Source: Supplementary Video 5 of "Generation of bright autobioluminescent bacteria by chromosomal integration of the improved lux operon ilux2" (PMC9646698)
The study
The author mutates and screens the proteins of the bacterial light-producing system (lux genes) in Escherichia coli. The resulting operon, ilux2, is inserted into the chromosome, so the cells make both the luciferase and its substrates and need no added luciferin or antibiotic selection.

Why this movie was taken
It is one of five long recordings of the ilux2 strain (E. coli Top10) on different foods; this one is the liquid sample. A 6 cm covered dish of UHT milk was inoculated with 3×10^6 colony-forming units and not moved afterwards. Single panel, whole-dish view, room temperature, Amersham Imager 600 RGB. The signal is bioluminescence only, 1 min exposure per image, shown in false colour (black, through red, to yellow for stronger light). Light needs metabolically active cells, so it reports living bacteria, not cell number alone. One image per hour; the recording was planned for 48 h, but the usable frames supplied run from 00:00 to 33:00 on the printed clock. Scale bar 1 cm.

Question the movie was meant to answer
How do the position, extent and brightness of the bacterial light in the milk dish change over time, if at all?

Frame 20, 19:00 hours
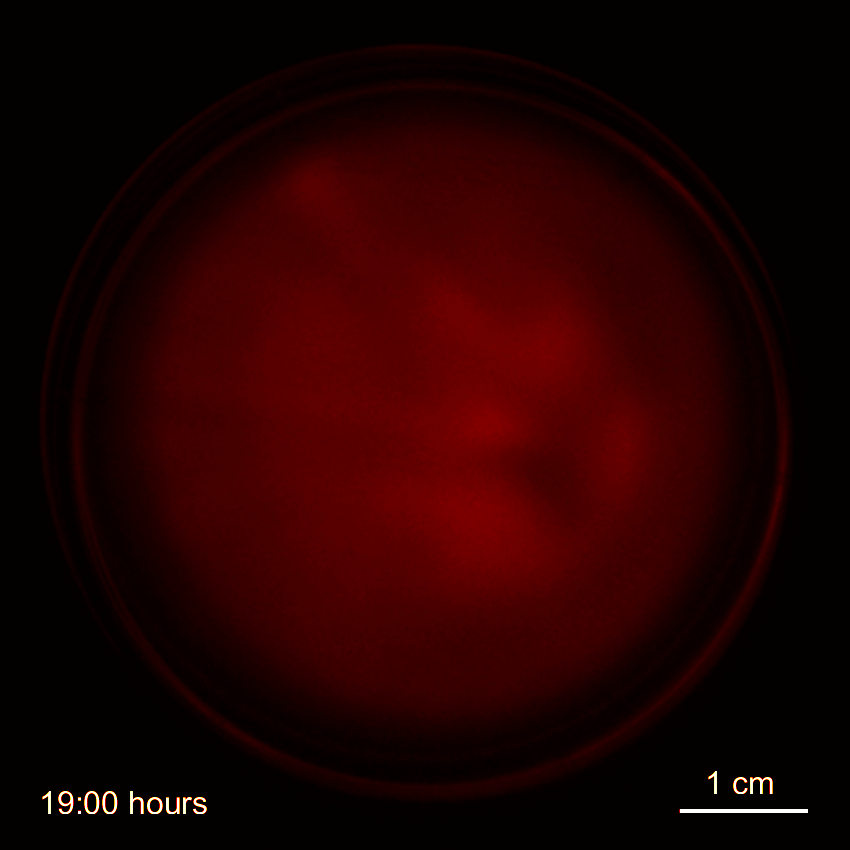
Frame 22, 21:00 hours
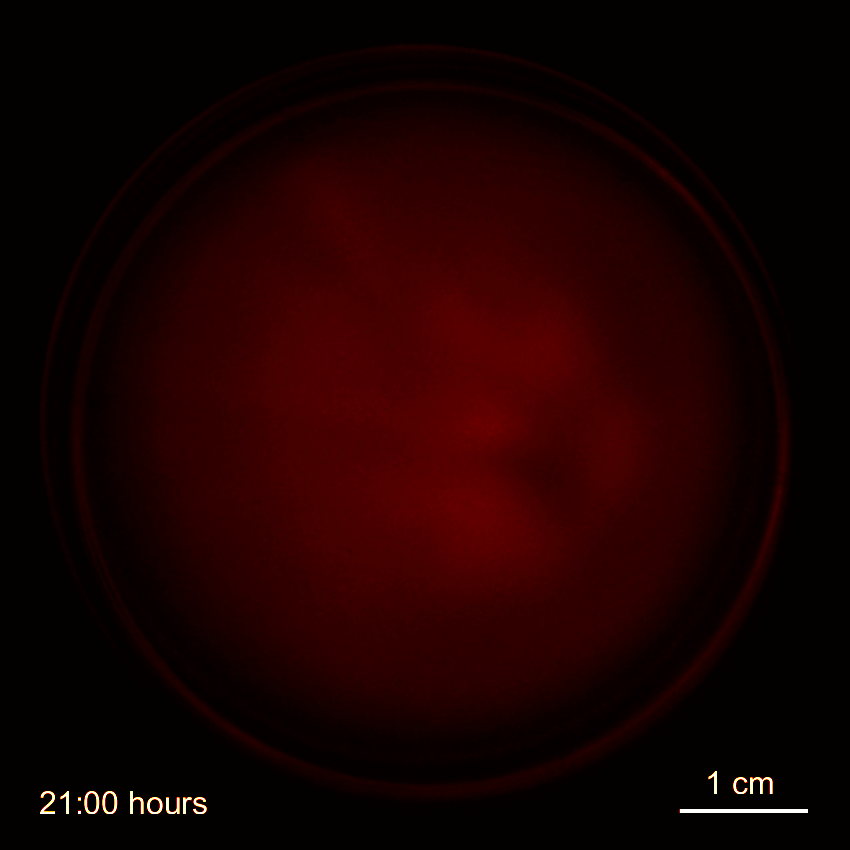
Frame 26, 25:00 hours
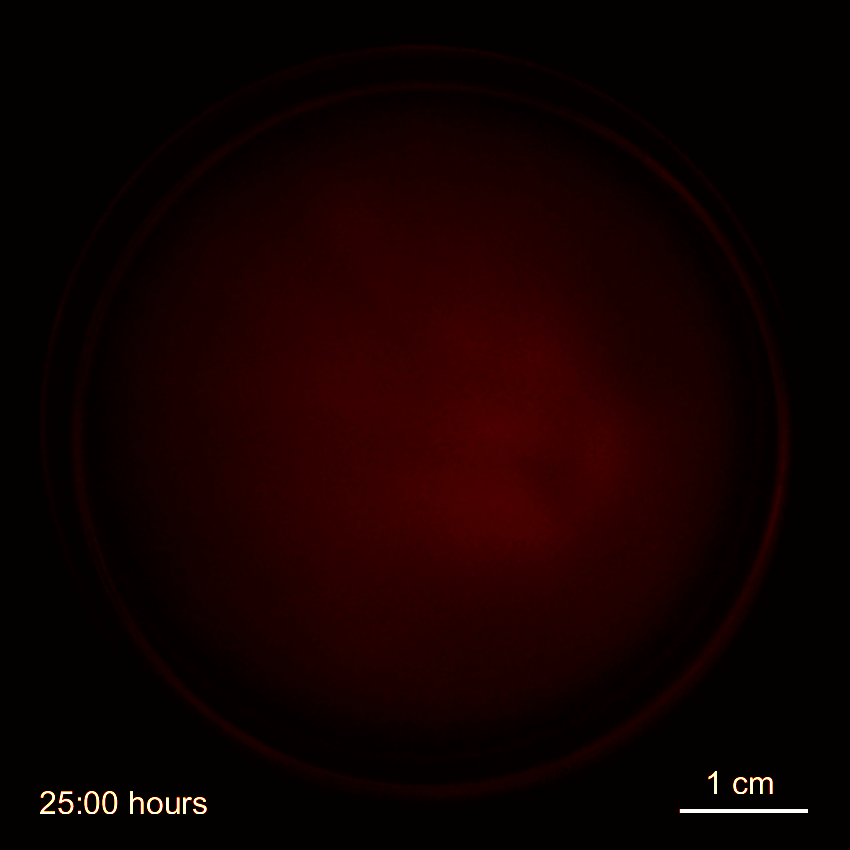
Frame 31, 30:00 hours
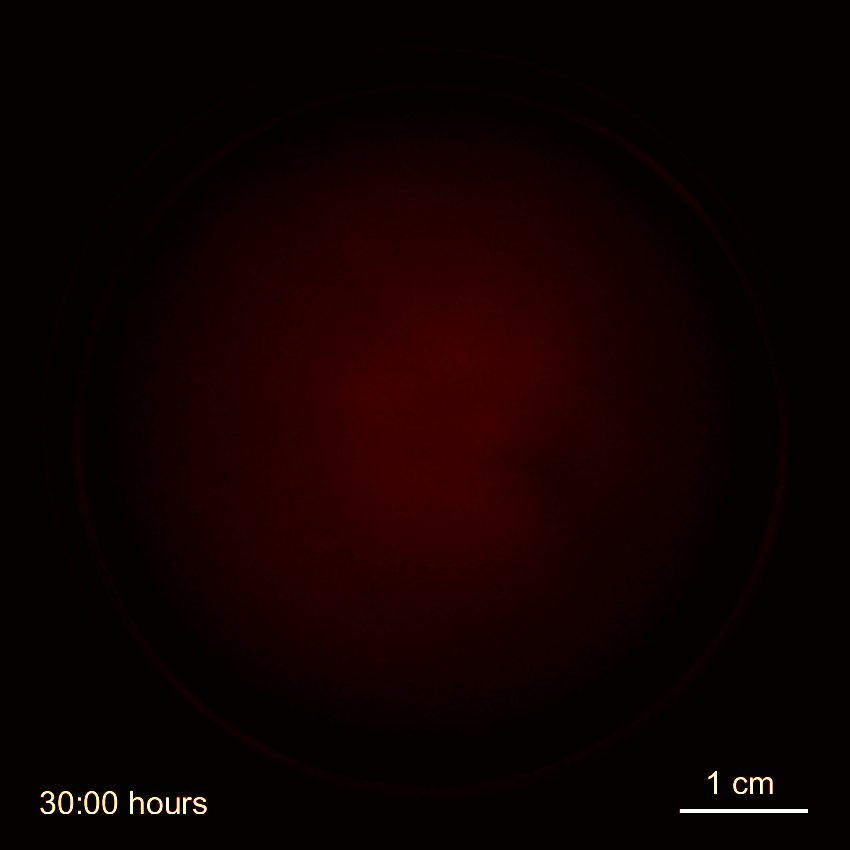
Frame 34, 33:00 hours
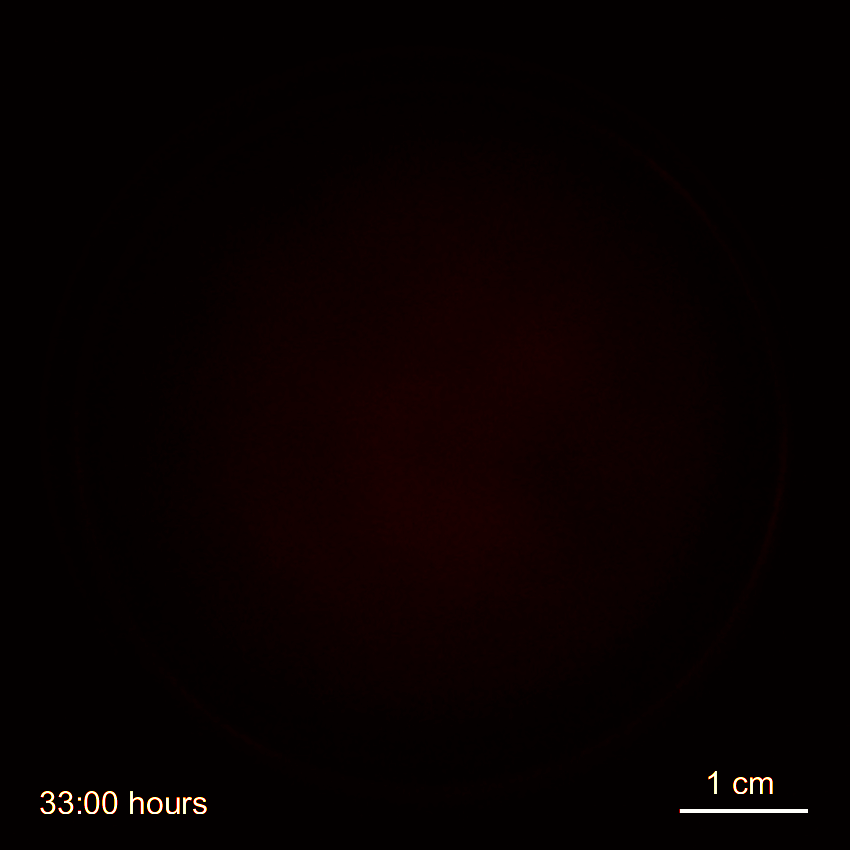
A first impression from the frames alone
A recovery of bacterial light crosses the fading dish as a travelling wave. Seen: after more than ten hours of decline, light rises first in and beside the sparse pocket (24:00 to 26:00), then left of centre (27:00 to 28:00), then upper left (29:00 to 30:00). The notes measured about 5 mm an hour and a gain of 10 to 30% at each place, while the pocket's notch and the central tip hardly move, so this is a change of activity more than transport. Established: LuxAB needs O2, FMNH2 and aldehyde, so dim living cells can relight. Inference: O2 may return in sequence as respiration falls, cells may switch to a second food such as acetate or peptides, or a product may spread between neighbours. Free diffusion of a small molecule would take far longer than an hour to cover 5 mm, so simple diffusion from one source is unlikely. Staggered local timing, a relay between cells or slow flow is needed.

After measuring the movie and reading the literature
Second glow sweeps across the milk, then dies
In one still dish of milk, the bacteria's light fades for half a day, then rises again by about 15%, one region after another from lower right to upper left, and each region then goes dark; why is unknown.

In one still dish of milk, E. coli light peaks at about 11 hours and fades. The first reader saw a late recovery crossing the dish. It is real: 98 of 98 separate blocks brighten by more than 5% after hour 22, against 2 of 98 showing any rise in hours 15-21. The rise begins in the dark pocket right of centre at 23 to 24 h and reaches the top left at about 28 h. As a plane it advances at 8 mm/h, faster than the reported 5. One side falls while the other rises, so a change of gain or scaling cannot make it.

The sequel was missed. In all 98 blocks a steep fall follows, and three hours after the second peak the median block has lost half its light. The collapse crosses at about 15 mm/h, so the interval between minimum, peak and collapse shrinks along the path. A wave of fixed shape would not do that; staggered local clocks could.

The cause is untested. Oxygen, pH, food, depth and cell movement were not measured. The visible pattern hardly shifts, at most 0.16 mm/h, which argues against the whole population moving. I first took growing contrast as proof that resident cells brighten; synthetic controls showed that this test cannot separate brighter cells from added ones, and the last steps fit neither. Bands of swimming E. coli travel at 14-41 mm/h in medium, so a slower band is possible, though it would not explain the loss of half the light. Earlier light history predicts the order only weakly, which counts against the reading I favour: local switching to another food, or returning oxygen, followed by exhaustion. E. coli lux sensors in mixed wells do show several peaks, sudden truncation and acetate-driven light. I give it 40%.

Repeats are thin. No other movie shows the full sequence. In mashed potato an extinction front crosses the colony after 40 h and the far edge brightens by about 12% first, but only 6 of 37 blocks rise. Egg yolk shows none (0 of 21). Potato (110 of 125) and cucumber (36 of 40) re-brighten late, in dim spots with little or no order, so late recovery alone is common; the ordered sweep is what is particular to the milk.

The paper reports the 11 h peak and final darkness, not the recovery or fronts; Fig. 8e ends at 24 h. Within ten searches I found no spatial report of this sequence. Against PMC9139025, the spatial order is what remains new.

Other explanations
1. Migrating band of swimming cells, or flow of fluid over settled cells, about 20%. For: E. coli bands in medium run at 0.23-0.68 mm/min, i.e. 14-41 mm/h, so 8 mm/h is attainable; the contrast test does not exclude added cells. Against: light falls to 52% within 3 h of the second peak in the median block, more than departure of a 15% band would remove; Top10 motility in milk is unknown.
2. True relay between neighbours, about 15%. For: smooth ordered front with a small start point. Against: the lag changes along the path. Diffusion from one source over 40 mm at 1-2e-9 m2/s takes days (inference), so at least that form fails.
3. Contaminant or competitor spreading from one side, about 10%. For: non-sterile food samples; fronts in milk and mash. Against: no direct sign; directions differ.
4. Optical change (clotting, creaming), about 10%. For: milk scatters, and the late loss of contrast could be extra scatter. Against: rim light rises weakly in order at right, lower right, bottom and lower left; but it shows no bump at the top, upper left or left, so this support is partial.
5. Gain, display or room temperature, under 3%: opposite signs occur in one frame. No common direction appears across movies to suggest an imager gradient.

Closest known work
Nearest, opened: PMC9139025, PzntA-luxCDABE E. coli over 48 h. Same: several light peaks, abrupt truncation on glucose loss, later emission assigned to acetate or xylose. Differs: cadmium-induced sensor, defined sugars, no spatial axis. What is left as new: the spatial order (8 mm/h recovery, faster collapse) in an unstirred dish.
PMC9496673 (opened): constitutive rrnB P1-lux E. coli, acetate use seen as a rise in light; no space.
PMC5990789 (opened): bioluminescent E. coli in wells, moving aggregates, azimuthal waves and plumes over 24 h, attributed to self-phoresis; no single late recovery followed by collapse over a fixed pattern.
PMC5988668 (opened in part): migrating E. coli bands at 0.23-0.68 mm/min; cell density, not late light.
PMC8536744 (opened): E. coli travelling bands in a microchannel.
PMC9646698: the source.

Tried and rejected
Contrast test for activity versus added cells: first read as support, but synthetic controls show it cannot decide, and later steps fit neither model; withdrawn. Rigid wave: rejected. Advection of the visible pattern: rejected; flow over settled cells not tested. Order explained by earlier light history: weak correlations only. First noise control (h13-21) gave a 95th percentile rise of 0.16 in ln units, probably because late regions such as the pocket were still rising at its start; replaced by h15-21 and by blocks. First two S3 measurements failed or included burned-in text; a check used. Common direction across movies: none. Searches for Top10 genotype and lactose use found nothing usable, so no weight on it. Last search refused for quota. Tests that cannot be run: replicate milk dish, raw 16-bit images, tracer beads, oxygen or pH sensing, barrier.

